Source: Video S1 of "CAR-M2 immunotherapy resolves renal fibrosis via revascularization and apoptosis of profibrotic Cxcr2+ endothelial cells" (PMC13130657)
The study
The authors engineer M2-type macrophages with a chimeric antigen receptor against FAP, a surface protein of activated fibroblasts, plus an IL-4 gene ("CAR-M2"), and test them in cell culture and in mouse kidney fibrosis.

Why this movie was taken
It is part of the in vitro test of the engineered cells. CAR-M2 (labelled, shown orange; mScarlet red fluorescent protein) are cultured with GFP-expressing primary human renal fibroblasts (labelled, green) made FAP-positive with a lentivirus. The macrophages are most likely derived from the human THP-1 line; a stem-cell-derived version was also made. One fluorescence panel, live-cell microscopy. The methods describe a 1:1 co-culture at 37 °C for 24 h, imaged hourly, but the movie has about 38 distinct frames, so its interval and duration are unsure. No clock or scale bar is visible in the frames seen.

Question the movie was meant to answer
How do the CAR-M2 and the fibroblasts behave towards each other over time, and what, if anything, happens to the fibroblasts?

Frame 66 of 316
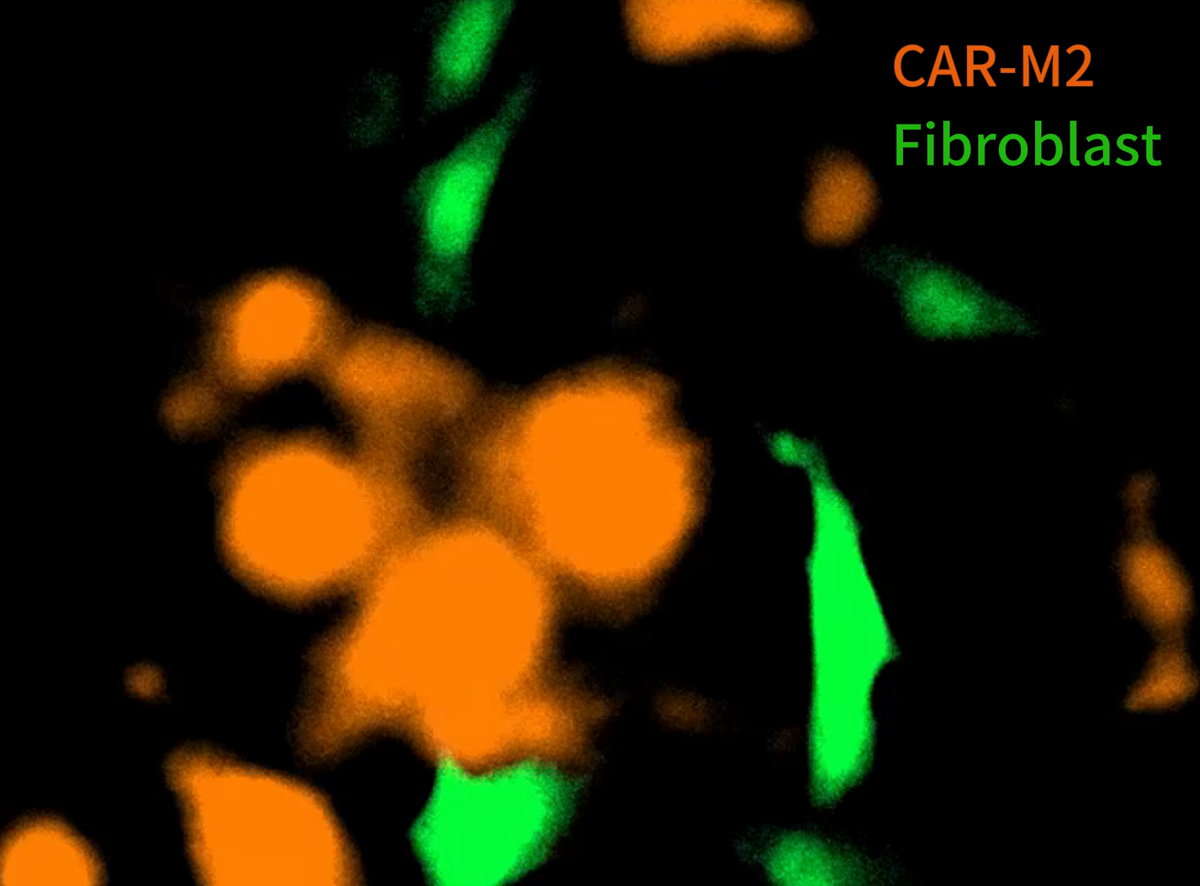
Two cell types share this dish: human renal fibroblasts expressing GFP and forced to display FAP, and M2-type macrophages carrying mScarlet, an anti-FAP receptor and an IL-4 gene. Macrophages normally crawl, probe neighbours with protrusions and engulf targets when phagocytic receptors cluster and drive actin around them. In other FAP-CAR macrophages, the receptor raises uptake of FAP-positive cells (PMC13229182), whereas IL-4 sustains the M2 programme. The co-culture asks whether FAP recognition leads to passing contact, stable adhesion, nibbling or whole-cell uptake.

The fibroblasts still look largely intact: most are tapered or spindle-shaped, as adherent fibroblasts are, and GFP fills their bodies, so their membranes are probably holding cytosolic protein in. Their differing brightness probably reflects unequal expression or focal height. The macrophages are mixed in shape; several large, rounded ones form a cluster with dimmer, spread cells or protrusions between them. At the cluster's lower edge, one macrophage abuts a compact, bright fibroblast along a broad, indented border, the clearest candidate for receptor engagement. The long fibroblast beside the cluster remains separate. No macrophage contains GFP; the two labels add in the merged image, so bright GFP would show even through saturated mScarlet, though faint GFP could fall below the display cut-off. Contact is therefore established, but one frame cannot separate FAP binding from ordinary crowding, and it shows no engulfment.

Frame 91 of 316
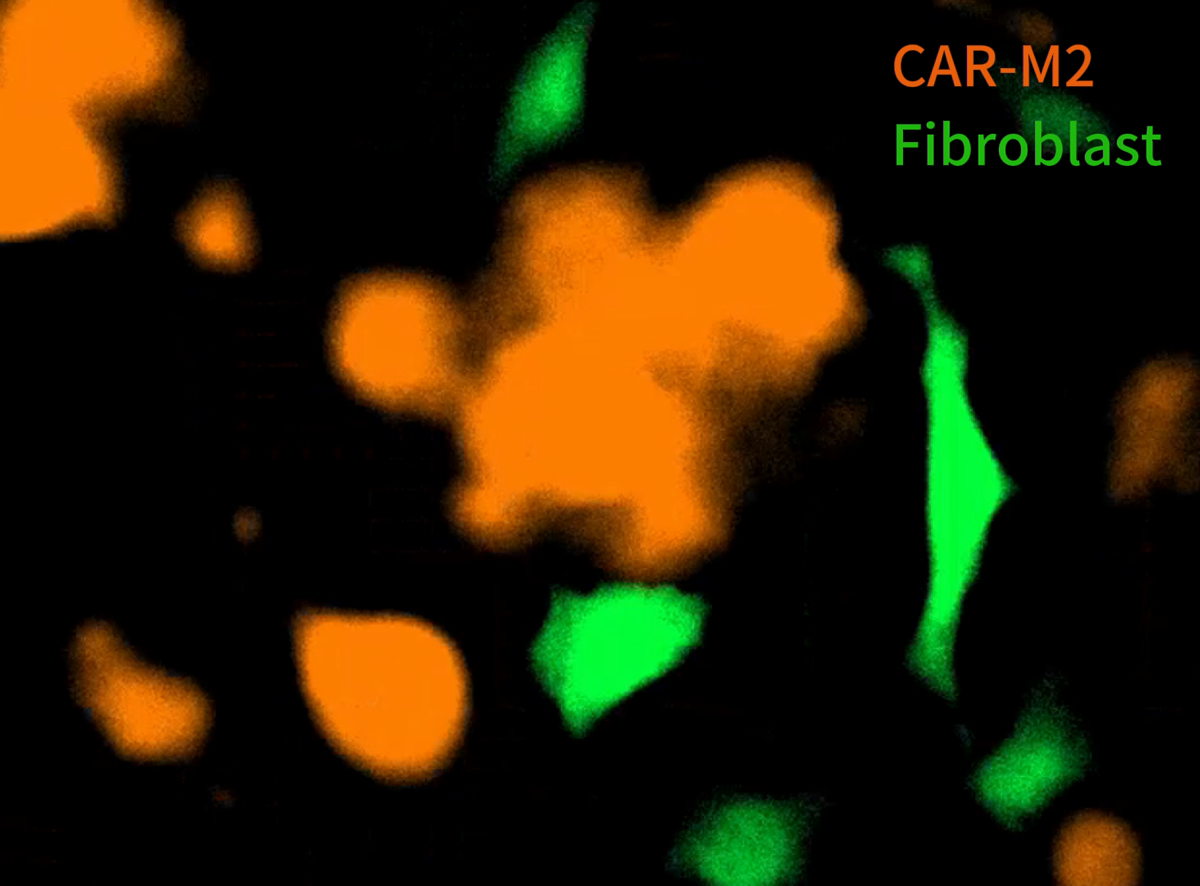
The macrophages are tightening their grip on one another more than on the fibroblasts. The whole field has shifted together, which is stage movement or reframing rather than migration. Measured against the two brightest fibroblasts, the cluster has stayed roughly in place but compacted: its central gap has filled, probably as a dimmer neighbour crawled or spread inward. Macrophage-macrophage adhesion would explain this; fusion is possible, but saturated mScarlet hides cell borders.

The macrophage facing the compact fibroblast now reaches down with two blunt lobes, and only one nearly touches it, so the broad contact has narrowed. This weakens my earlier reading of that border as receptor engagement: it looks more like probing by actin-driven protrusions than a phagocytic cup closing. The fibroblast keeps its GFP and angular shape. The long fibroblast has grown thinner and longer, with a tapered lower end, as a living, adherent cell does when it redistributes its adhesions. No uptake or fibroblast death is evident yet.

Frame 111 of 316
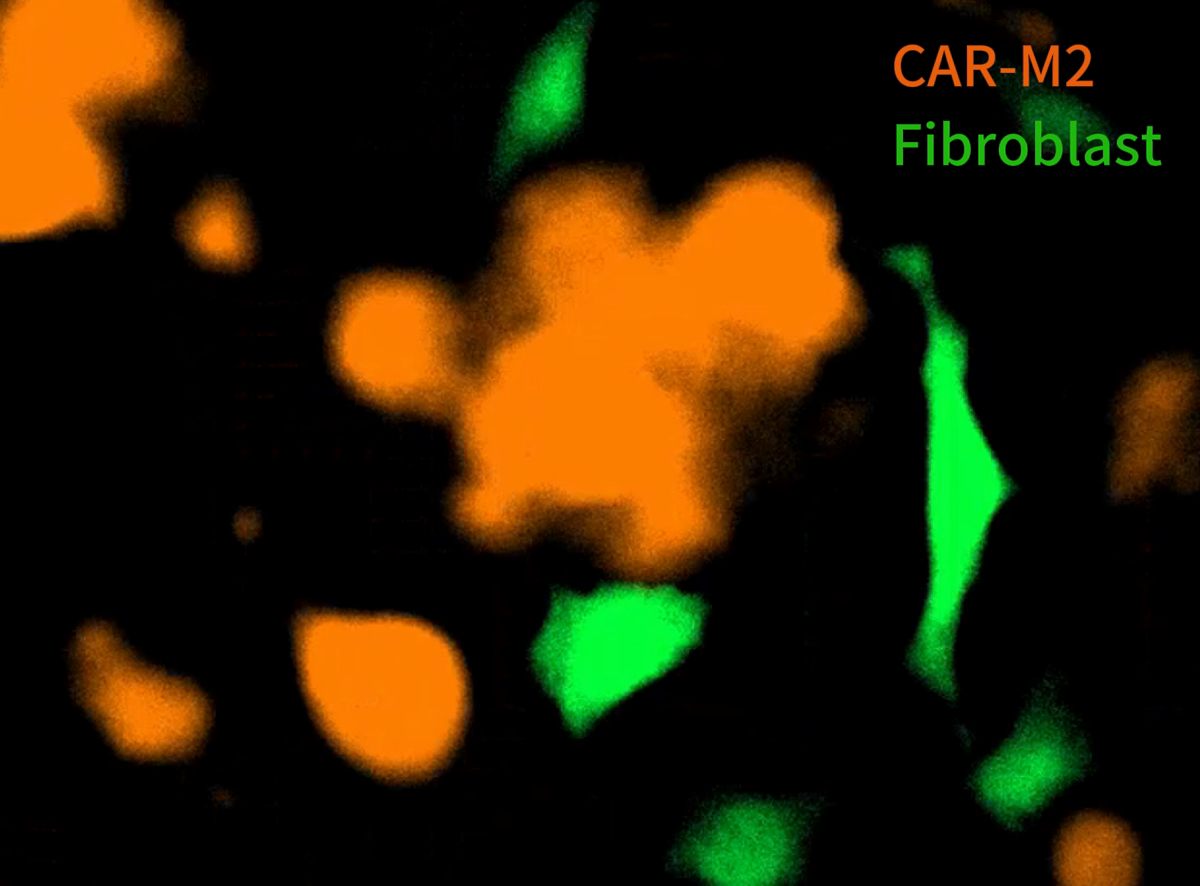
Neither the macrophages nor the fibroblasts visibly changed. Every cell keeps its outline and brightness, down to the grain at the dim edges, so the movie is most likely holding or repeating one recorded image. Living macrophages at 37 °C would normally ruffle or shift at least slightly between true time points. This stillness is therefore not evidence that the macrophages have settled into stable adhesion, or that the blunt lobe facing the compact fibroblast has stalled.

The biological state stands where it was: the clustered macrophages remain massed together, one lobe sits at the fibroblast's upper edge without wrapping it, and both bright fibroblasts still retain GFP and their angular or elongated shapes. Whether that near-contact becomes FAP-driven binding and engulfment, or is withdrawn as passing probing, has to be judged from later images.

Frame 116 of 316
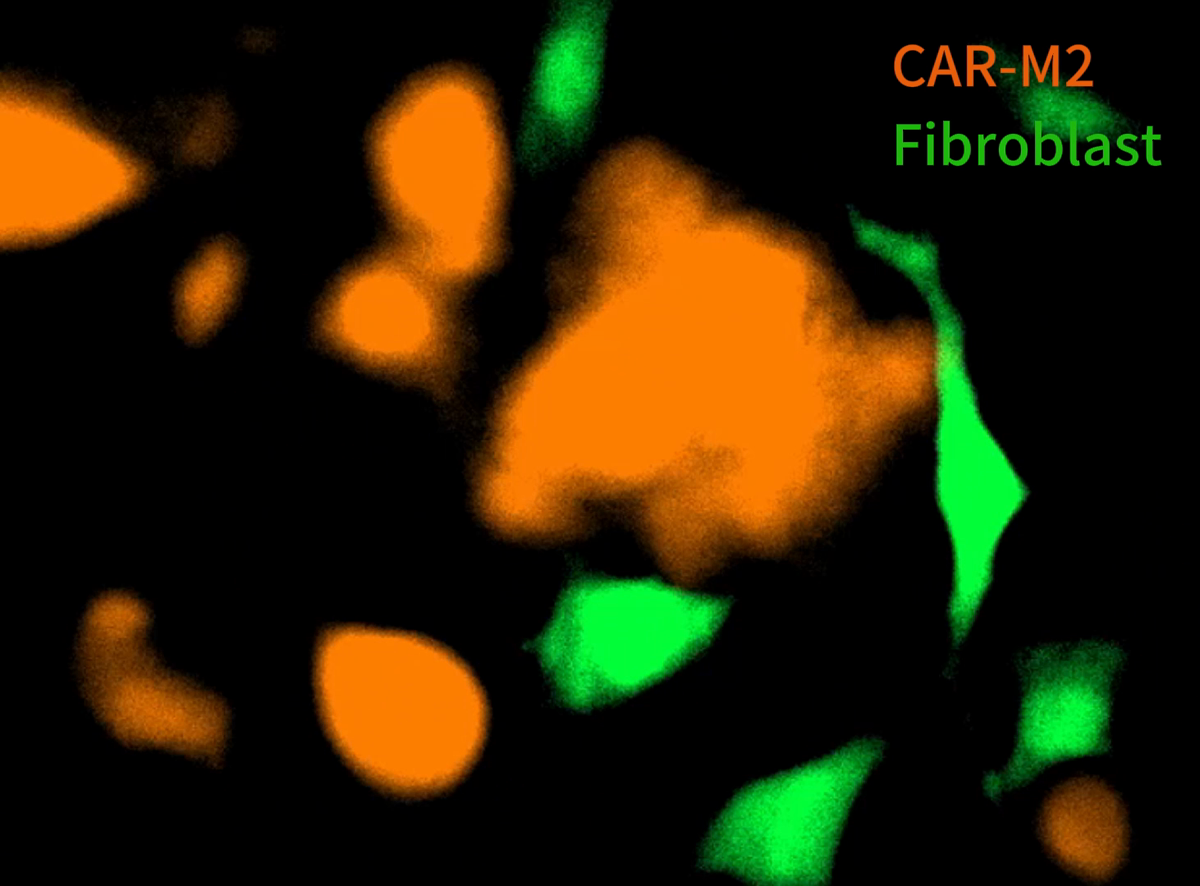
The macrophage cluster has now reached the long fibroblast. A blunt, dimmer arm extends from the cluster's side and meets the fibroblast's narrow upper shaft, with slight signal overlap at the border. Actin-driven probing would produce such an arm, though the faint macrophage material seen there earlier may instead be a separate cell now bridging the gap. FAP binding could stabilise this touch, but it does not yet wrap the fibroblast. The fibroblast remains bright and has extended and bent its upper process while its lower end narrowed, consistent with active remodelling of its adhesions.

The macrophages also exchange neighbours: the round cell beside the cluster has separated and now touches an elongated macrophage, probably newly arrived from the neighbouring group. Their clustering is therefore more labile than I suggested, and fusion is unlikely for that cell. At the compact fibroblast, only a dim macrophage tip touches the upper edge; the fibroblast keeps its GFP and fine projections, with no uptake evident.

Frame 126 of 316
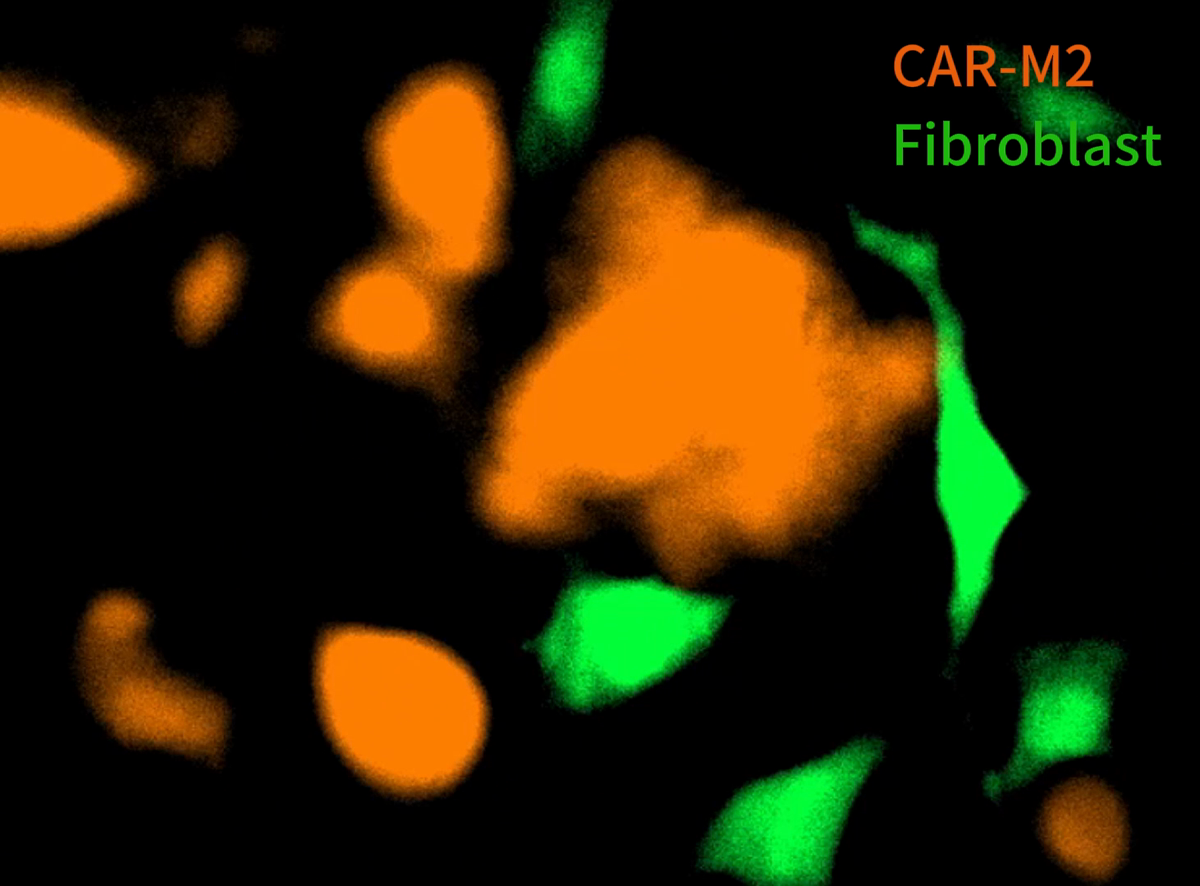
Neither cell type visibly changed: the macrophage cluster, its arm on the long fibroblast and the dim tip at the compact fibroblast are the same down to the grain of their faint edges, so this is again one recorded image being held. The stillness therefore says nothing about how long either contact lasts. The arm's touch on the fibroblast shaft has so far been caught at only one recorded time point, which cannot separate FAP-stabilised adhesion from a brief probe.

The hold also affects how the previous step should be read. The macrophages' exchange of neighbours and the arm's arrival both fell between two recorded images, so their speed and order are unknown, and the identity I gave the separated round cell is a guess. Both contacted fibroblasts still hold their GFP and their drawn-out or angular shapes, with no sign yet of engulfment or lysis.

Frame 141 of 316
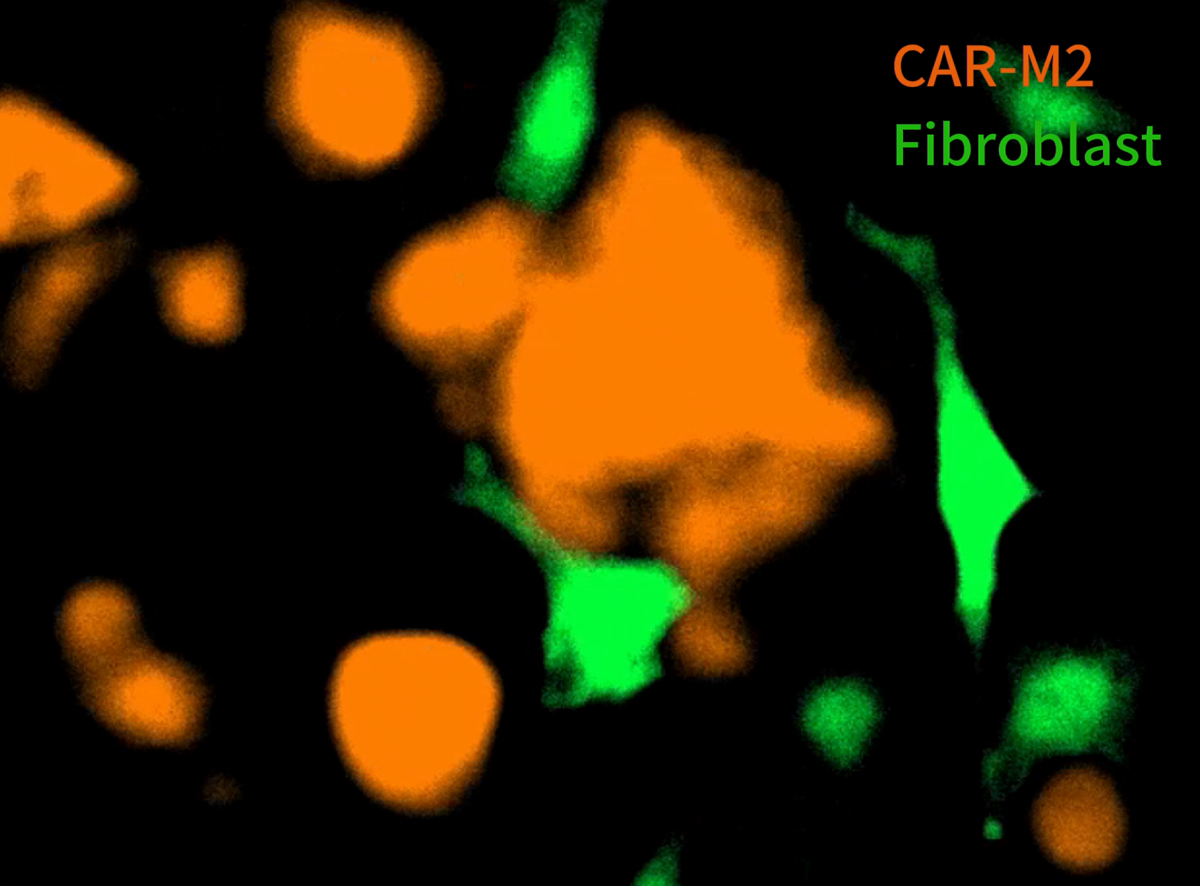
The macrophages have let go of one fibroblast while engaging another more closely. The cluster's arm has withdrawn from the long fibroblast, leaving a clear gap and an intact, bright cell, so that touch now looks like passing probing rather than FAP-stabilised adhesion. The compact fibroblast instead sends a branched process along the cluster's flank, with slight signal overlap, while a small, dim macrophage or lobe presses against its other side. Contact from two sides would give the receptor more FAP to bind, but the fibroblast's own crawling could also produce it, and no cup encloses it.

A bright macrophage has joined the cluster, where the upper fibroblast's blunt end now meets the junction.

The large tapered fibroblast at the lower edge is gone; a small, rounded GFP body lies nearby and a sliver remains at the border. It may have rounded up, fragmented or crawled out of view. No macrophage touches that body, so this is not evidence of engulfment.

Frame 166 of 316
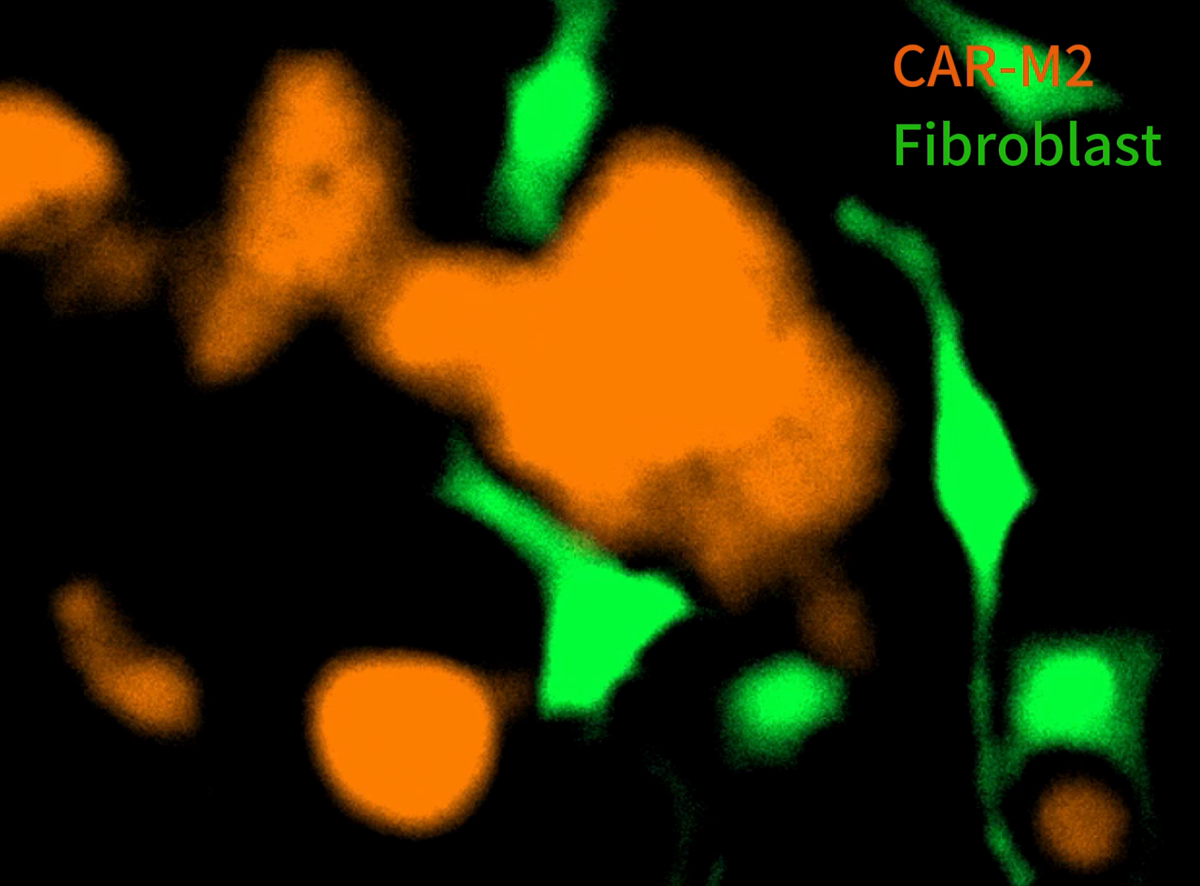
The fibroblasts are holding their ground while the macrophages link up with one another. The large round macrophage beside the upper fibroblast has spread into an elongated, two-lobed shape, possibly after meeting its small neighbour, and a dim bridge now joins it to the cluster. Adhesion between macrophages could explain this, though blurred mScarlet may exaggerate the bridge.

The small macrophage lobe is no longer at the compact fibroblast's side; a dim one now lies near the rounded GFP body. The compact fibroblast keeps its process along the cluster and a concave, intact edge, so the two-sided contact did not proceed to engulfment. The long fibroblast appears to extend a thin lower process past the dim round macrophage, and the fibroblast beside that macrophage curves around it without being enclosed.

The rounded body is now larger, brighter and oval, as a living cell settling or spreading might be rather than a fragment. However, GFP is brighter and its edges softer across the whole field, with the macrophages blurred too, so a change of focus or exposure accounts for part of this, and none of it need mean higher expression.

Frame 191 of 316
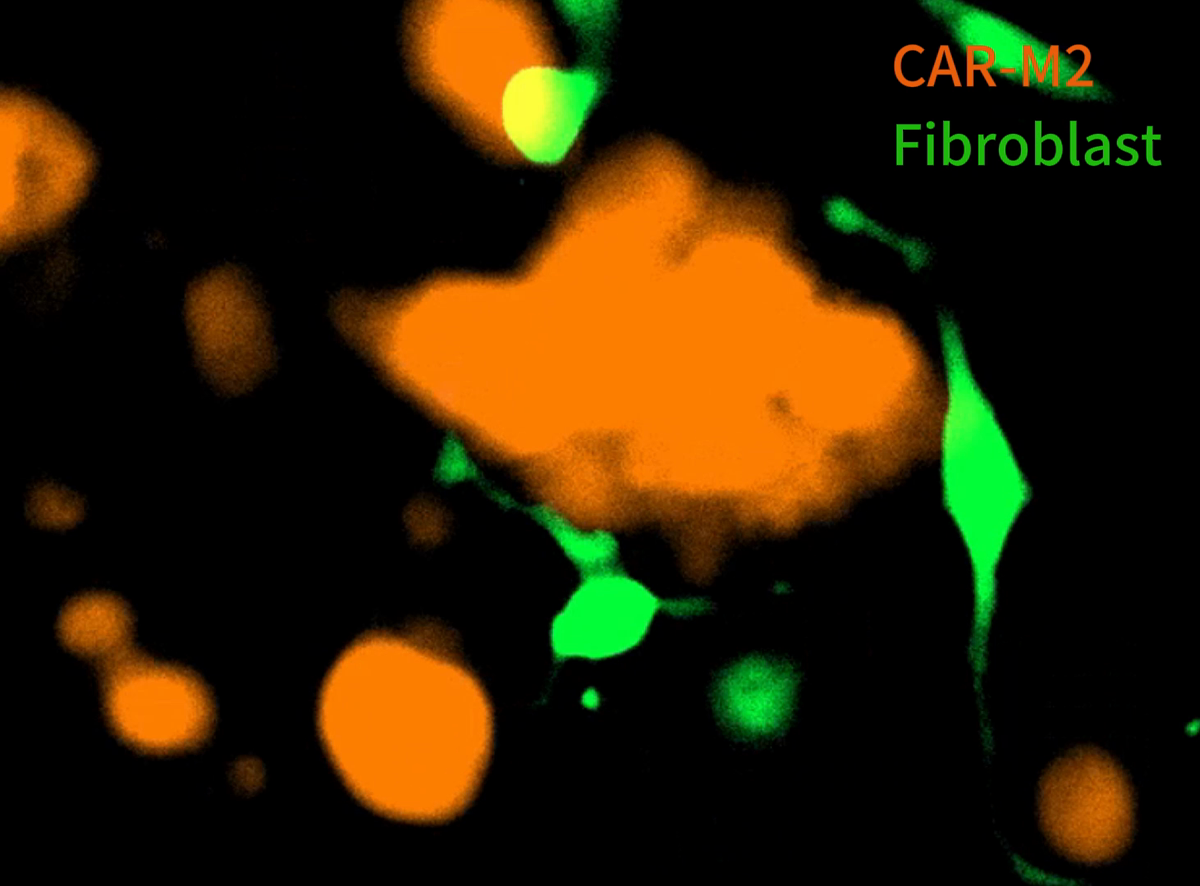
Several fibroblasts are now losing their spread, anchored form, which may be damage or reversible retraction. The compact fibroblast has contracted into an oval body of about half its former area, with thin, beaded processes and small GFP pieces nearby, as happens when adhesions fail and a cell retracts or begins to fragment. Its thin upper process still follows the cluster's edge, and a faint GFP spot just inside the macrophage outline continues its line, so the process probably passes over or under a macrophage. The long fibroblast keeps a bright body, but its upper process appears severed, while the cluster's flank has advanced to touch it.

The upper fibroblast's body has rounded up, and about half of it overlaps an mScarlet macrophage. FAP binding could be starting an engulfment, but the macrophage's soft edge runs straight across the sharply focused body without bending round it, so two cells stacked at different heights explain it at least as well.

The square fibroblast beside the dim macrophage has gone, by death, detachment or migration. The isolated round body is back to its earlier brightness, as the field-wide brightening has passed, so its dimming is not evidence of damage. Since it and the compact fibroblast's main body are not enclosed, contact-triggered or secreted toxicity, or general culture stress, remain possible. The macrophage bridge has also broken, so that link was transient.

